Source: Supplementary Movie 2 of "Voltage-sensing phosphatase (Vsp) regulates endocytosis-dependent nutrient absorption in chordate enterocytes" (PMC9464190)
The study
The authors study Dr-Vsp, a zebrafish membrane protein that dephosphorylates phosphoinositides in response to membrane voltage. They examine where it is found and what it does in gut cells called lysosome-rich enterocytes, which take up dietary protein by endocytosis.

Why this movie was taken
MDCKII cells (a dog kidney epithelial line) were used as a culture model for the compartments involved in epithelial endocytosis. The cells were transiently co-transfected with zebrafish Vsp fused to mCherry (magenta) and Rab11 fused to EGFP (green), a marker of recycling endosomes. Where magenta and green coincide, the overlay looks white or pale. There is one merged panel and no drug or other treatment is mentioned. It is a time-lapse of 31 frames; the frame interval and total duration are not stated and no clock is printed. Scale bar 20 µm. A companion movie uses a different marker, Rab5.

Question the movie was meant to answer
Where is the Dr-Vsp signal in the cell over time, and how does its distribution compare with that of the Rab11 signal?

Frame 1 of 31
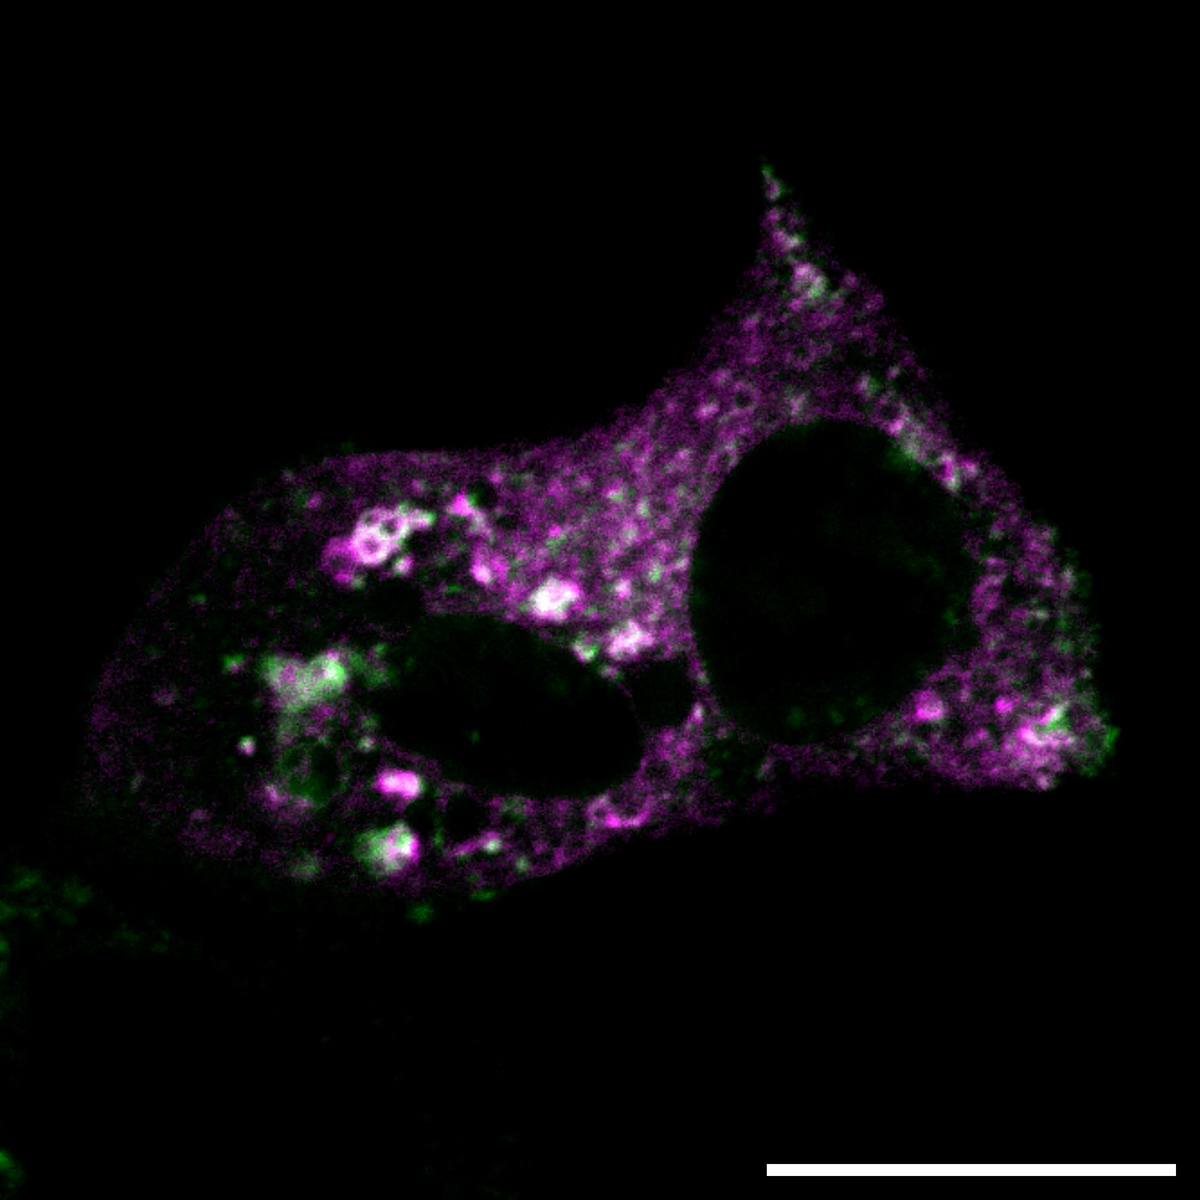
These kidney epithelial cells sort what they internalise: cargo enters early endosomes, then goes to lysosomes or returns to the surface through Rab11-bearing recycling endosomes. Phosphoinositides help give each membrane its identity, so a phosphatase such as Dr-Vsp could influence sorting wherever it resides. The movie asks whether Dr-Vsp travels with Rab11 membranes; it reports location, not enzyme activity or membrane voltage.

At the start, Dr-Vsp lies mostly on internal membranes. It fills the cytoplasm around two signal-free nuclei (two touching cells, or possibly one binucleate cell) as a fine punctate haze, and no continuous rim marks the plasma membrane. The haze is probably small vesicles plus some protein still in the ER, since the cells are overexpressing it.

Dr-Vsp and Rab11 overlap strongly on larger compartments near the oval nucleus, including a cluster of vesicles whose ring-shaped outlines place both proteins on the limiting membrane around an unlabelled lumen. The overlap is partial, however: a neighbouring cluster is richer in Rab11, while some bright bodies carry mainly Dr-Vsp and may be early or late endosomes or lysosomes. One frame cannot separate shared membranes from vesicles packed closer than the resolution, so joint movement will be the better test.

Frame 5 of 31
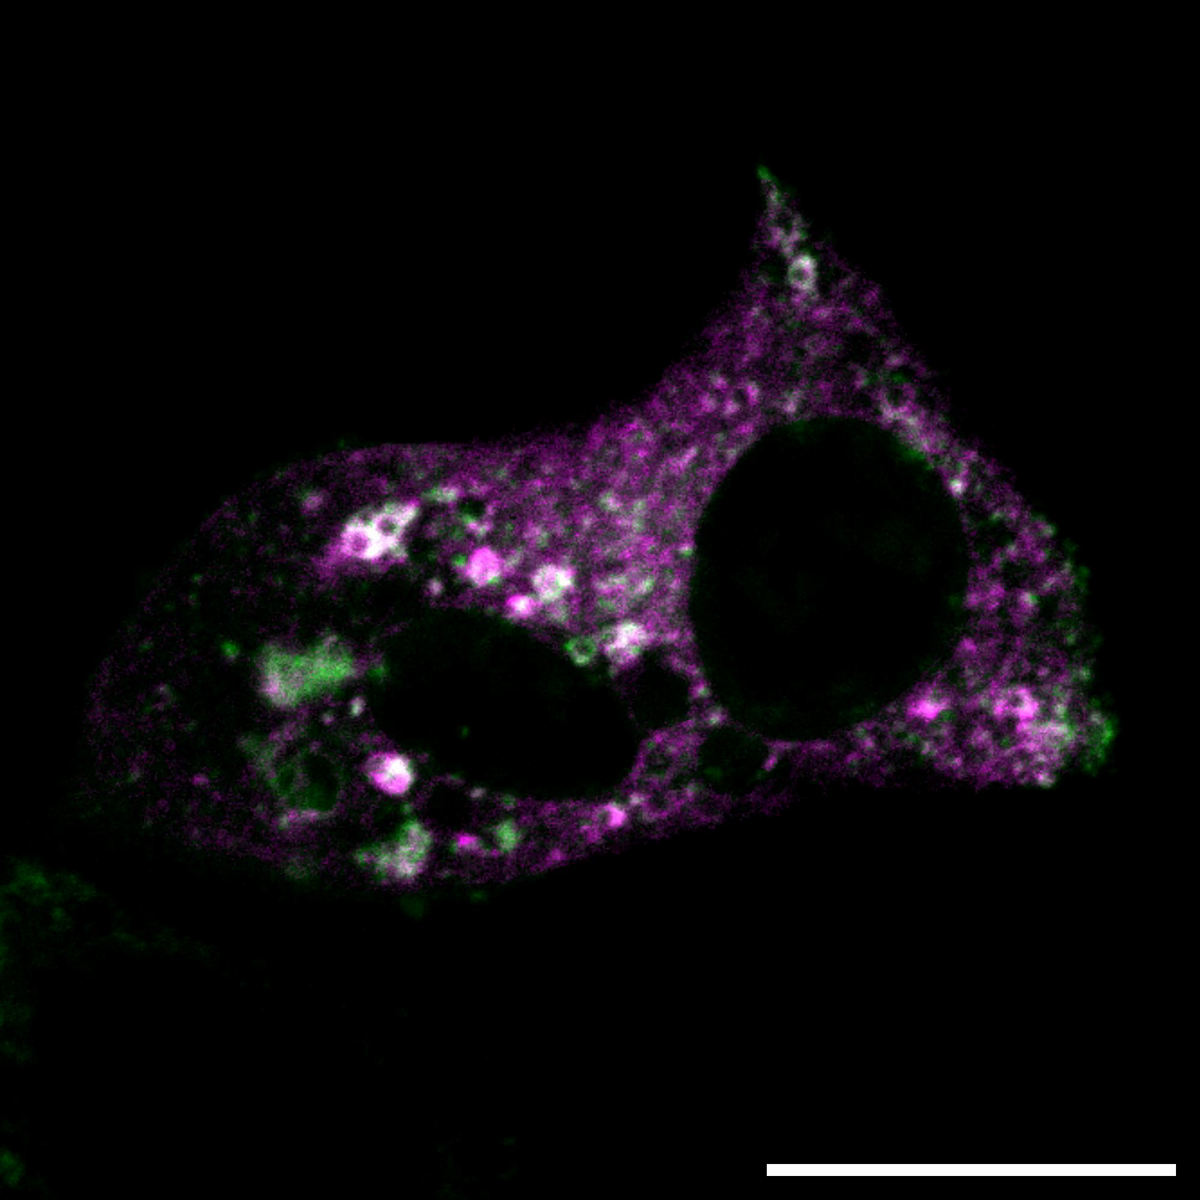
Dr-Vsp and Rab11 stay together on the larger endosomes while these membranes are remodelled, which strengthens the case for shared membranes over chance crowding. The ring-shaped cluster beside the oval nucleus shifts and rearranges but keeps both proteins on its rims, and a vesicle in the tapering cell process now shows a clear ring carrying both.

A double-labelled compartment above the oval nucleus becomes two-lobed, then by the current frame lies as a Rab11-positive ring beside a smaller, Dr-Vsp-rich body. This could be fission that sorts the two proteins unequally, or two docked vesicles drifting apart; no connecting neck is resolved.

Overlap remains selective: a small neighbouring ring stays Rab11-rich with little Dr-Vsp, and the Rab11-rich cluster remains distinct. The body below the nucleus, earlier among those carrying mainly Dr-Vsp, now rounds up and looks partly Rab11-positive, so it probably is not purely Dr-Vsp. No continuous Dr-Vsp rim appears at the cell surface.

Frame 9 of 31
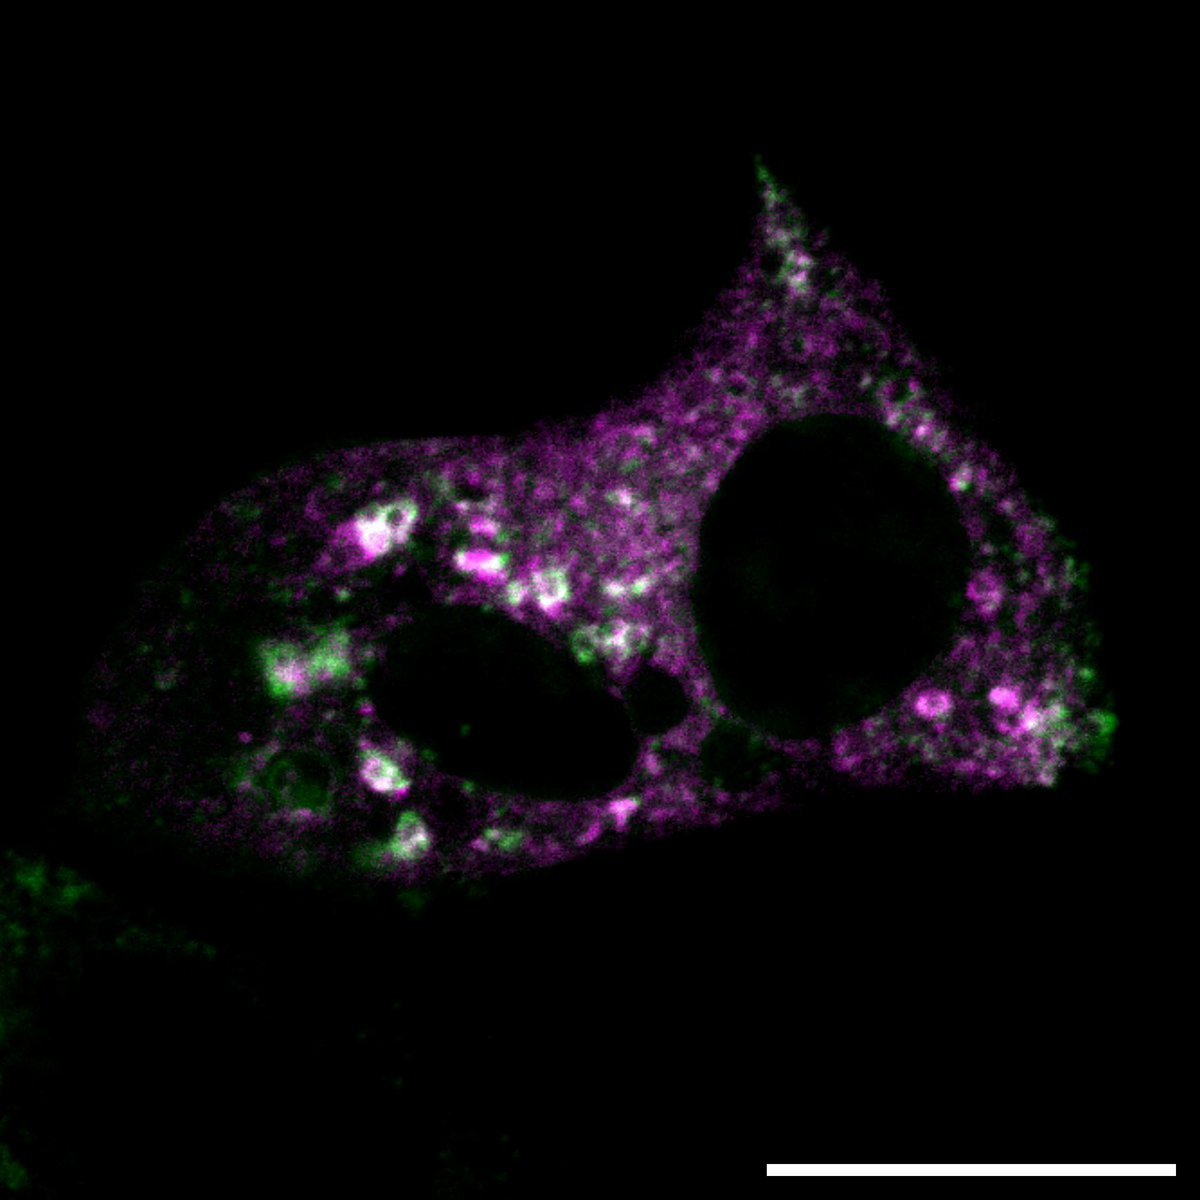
Dr-Vsp and Rab11 keep sharing endosomes, but they appear to occupy different parts of some of them. The rounded body at the lower edge of the oval nucleus opens into a ring carrying both proteins, then elongates, confirming that it is not purely Dr-Vsp. Just below it, a loose cluster tightens into a double-labelled ring with a Rab11-rich extension, possibly a recycling domain or simply an attached vesicle.

Above the nucleus, the small Dr-Vsp-rich body touches its neighbouring ring again and afterwards looks paler and more Rab11-positive. Renewed contact favours repeated docking or partial fusion over completed fission, though a vesicle entering the focal plane could look the same. A nearby Dr-Vsp-rich body flattens, with Rab11 along its edges.

The Rab11-rich cluster resolves into two lobes, one with Dr-Vsp at its centre, so it is not a Dr-Vsp-free compartment. Dr-Vsp remains internal, with no continuous surface rim and many puncta with little Rab11.

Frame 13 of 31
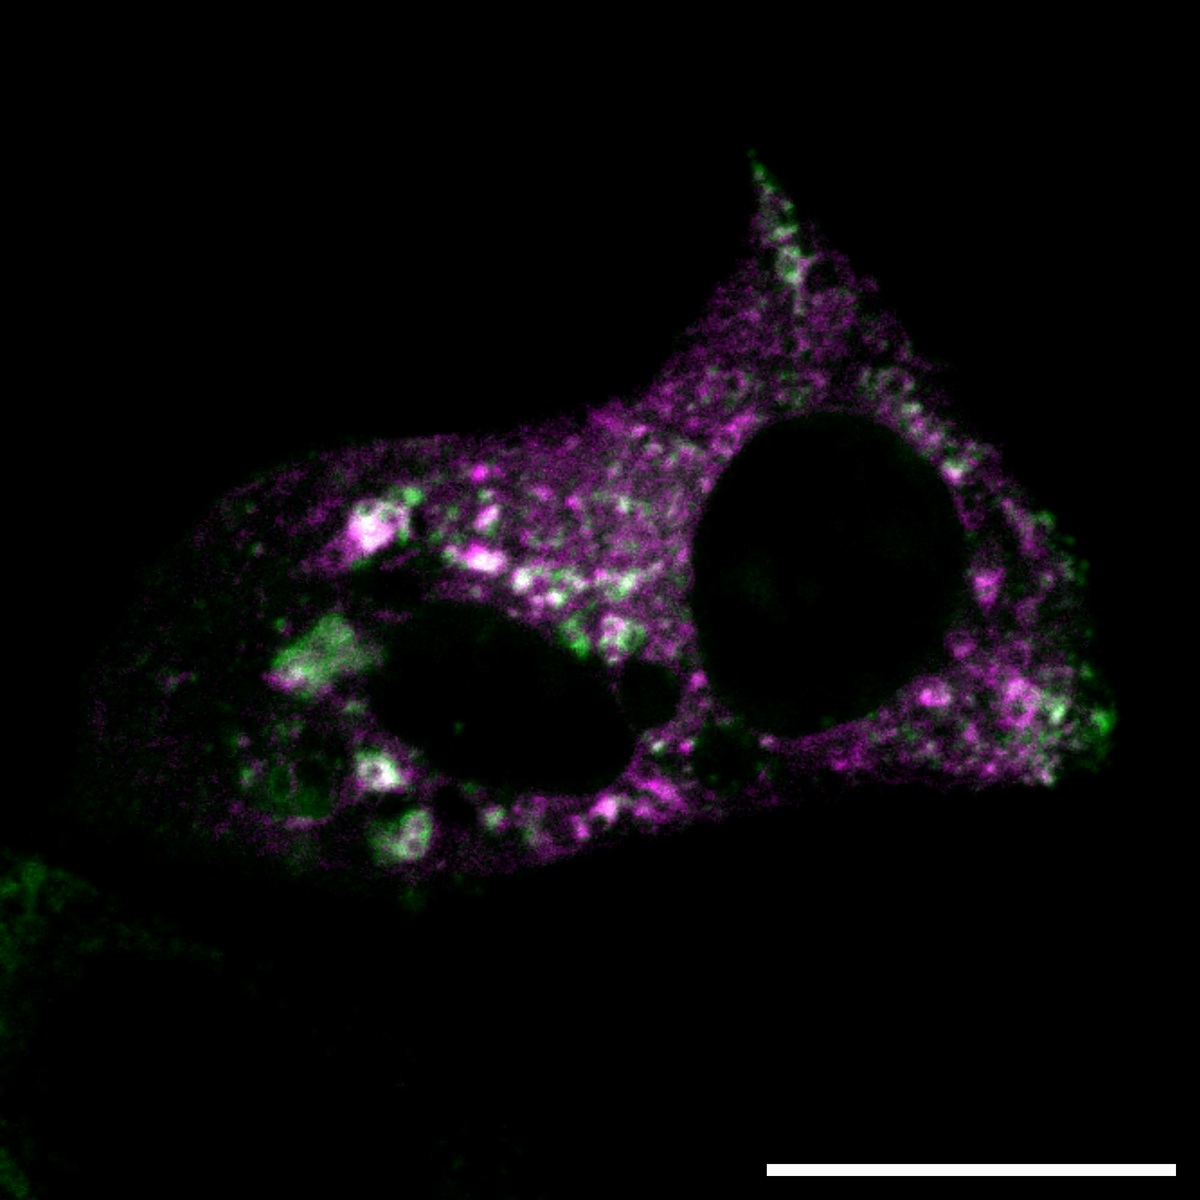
Endosomes carrying both Dr-Vsp and Rab11 are being remodelled, and the two proteins are not always redistributed together. The double-labelled ring above the oval nucleus first compacts, then opens and stretches, and ends as a row of smaller puncta that mostly still carry both. It probably tubulates or breaks up, although drift out of the focal plane could also dissolve a ring.

The large ring cluster instead extends a Rab11-rich tip that becomes a nearly separate spot, while Dr-Vsp stays concentrated in the main body. This is what a recycling carrier forming from a sorting endosome would look like, but a docked vesicle moving away is not excluded. The Rab11-rich extension on the lower ring persists, favouring a lasting domain or attachment over chance crossing.

The two lobes of the Rab11-rich cluster draw together, and their Dr-Vsp moves from the core to one edge. Other bodies, including a ring near the far cell margin, remain mainly Dr-Vsp, so overlap stays partial. Dr-Vsp still forms no continuous surface rim.

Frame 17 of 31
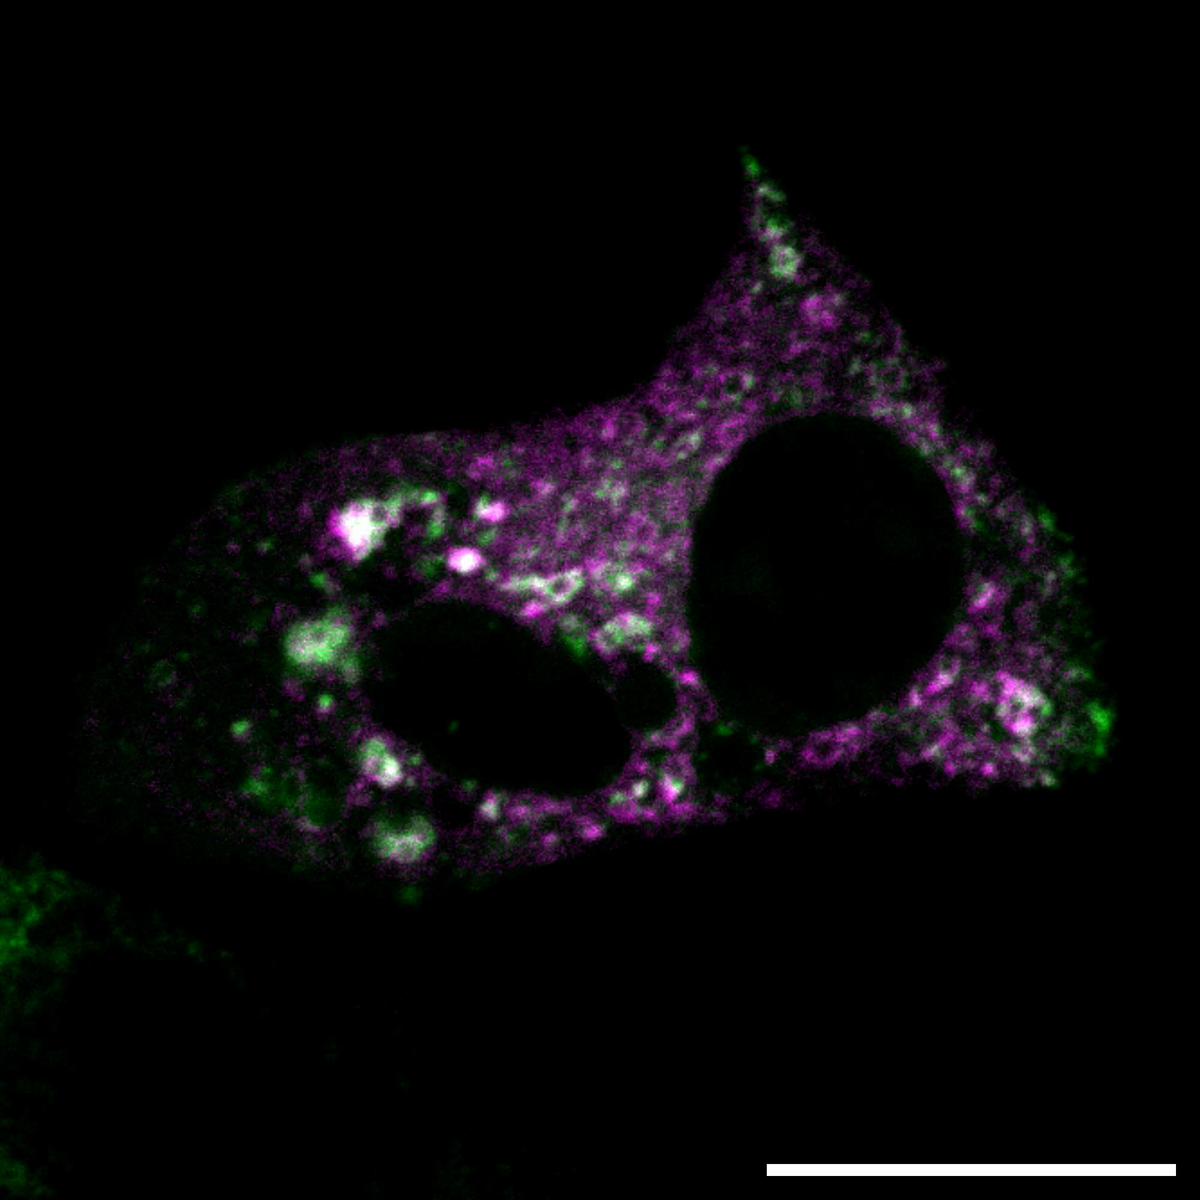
The largest mixed endosome is probably drawing membrane out into a tubule whose far part is relatively rich in Rab11. The short tip lengthens late in the interval into a curved arm that carries both proteins near the body and proportionally less Dr-Vsp toward its end. Most of both proteins stays in the compacting body, so this is at most a mild enrichment; the body's signals are clipped, which hides both its lumen and any loss of Dr-Vsp. A chain of docked vesicles would look similar, and no release is seen.

The row of puncta above the oval nucleus gathers into an elongated double-labelled loop. This weakens my suggestion that the ring had broken up: it was more likely stretched or partly out of focus, or its pieces re-fused. The two-lobed Rab11-rich cluster rounds up and Dr-Vsp becomes more central, while a nearby body shortens into a compact spot that stays Dr-Vsp-rich.

A slower change has become clear at the cell margins. Dr-Vsp relative to Rab11 has fallen by about a quarter in the outermost 1.5 µm since the start, roughly twice the fall in the interior, and the Rab11-rich patch at the far margin has grown. Dr-Vsp membranes may be moving inward while Rab11 carriers collect near the surface, but a shift of focus in the thin edge could contribute. Dr-Vsp remains internal.

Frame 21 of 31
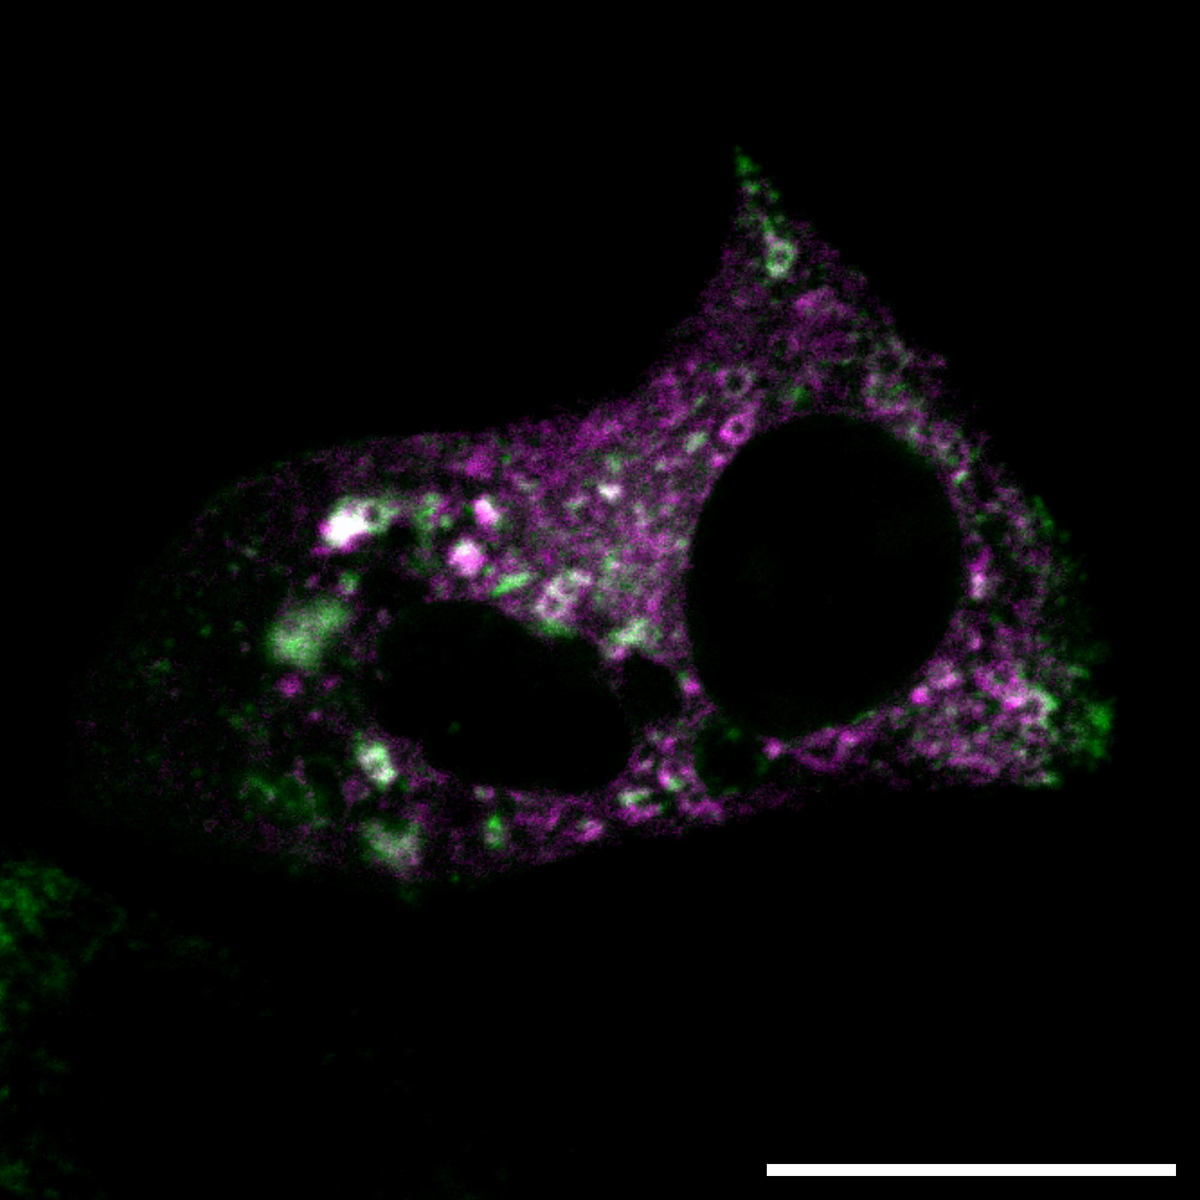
Dr-Vsp and Rab11 are separating on individual endosomes, although their overlap across the cell as a whole hardly changes. The double-labelled loop above the oval nucleus loses its continuity and resolves into a short Rab11-rich rod beside a pair of rings that retain both proteins, with more Dr-Vsp. This fits Rab11 membrane being sorted into a tubular carrier, though a rod that had only lain against the loop would separate the same way.

The largest mixed endosome keeps its bright double-labelled body, with a small ring at the base of its arm, while the arm's far part breaks into faint puncta. The arm may have fragmented or been a chain of vesicles all along; release still cannot be told from loss of focus.

The Rab11-rich cluster elongates and dims in both proteins together, so it gives no sign of Dr-Vsp leaving selectively. Conversely, a ring at the edge of the round nucleus, about 1 µm from rim to rim, carries mainly Dr-Vsp, so Dr-Vsp is not confined to Rab11 compartments. At the margins Dr-Vsp continues to thin relative to Rab11, and no continuous surface rim appears.

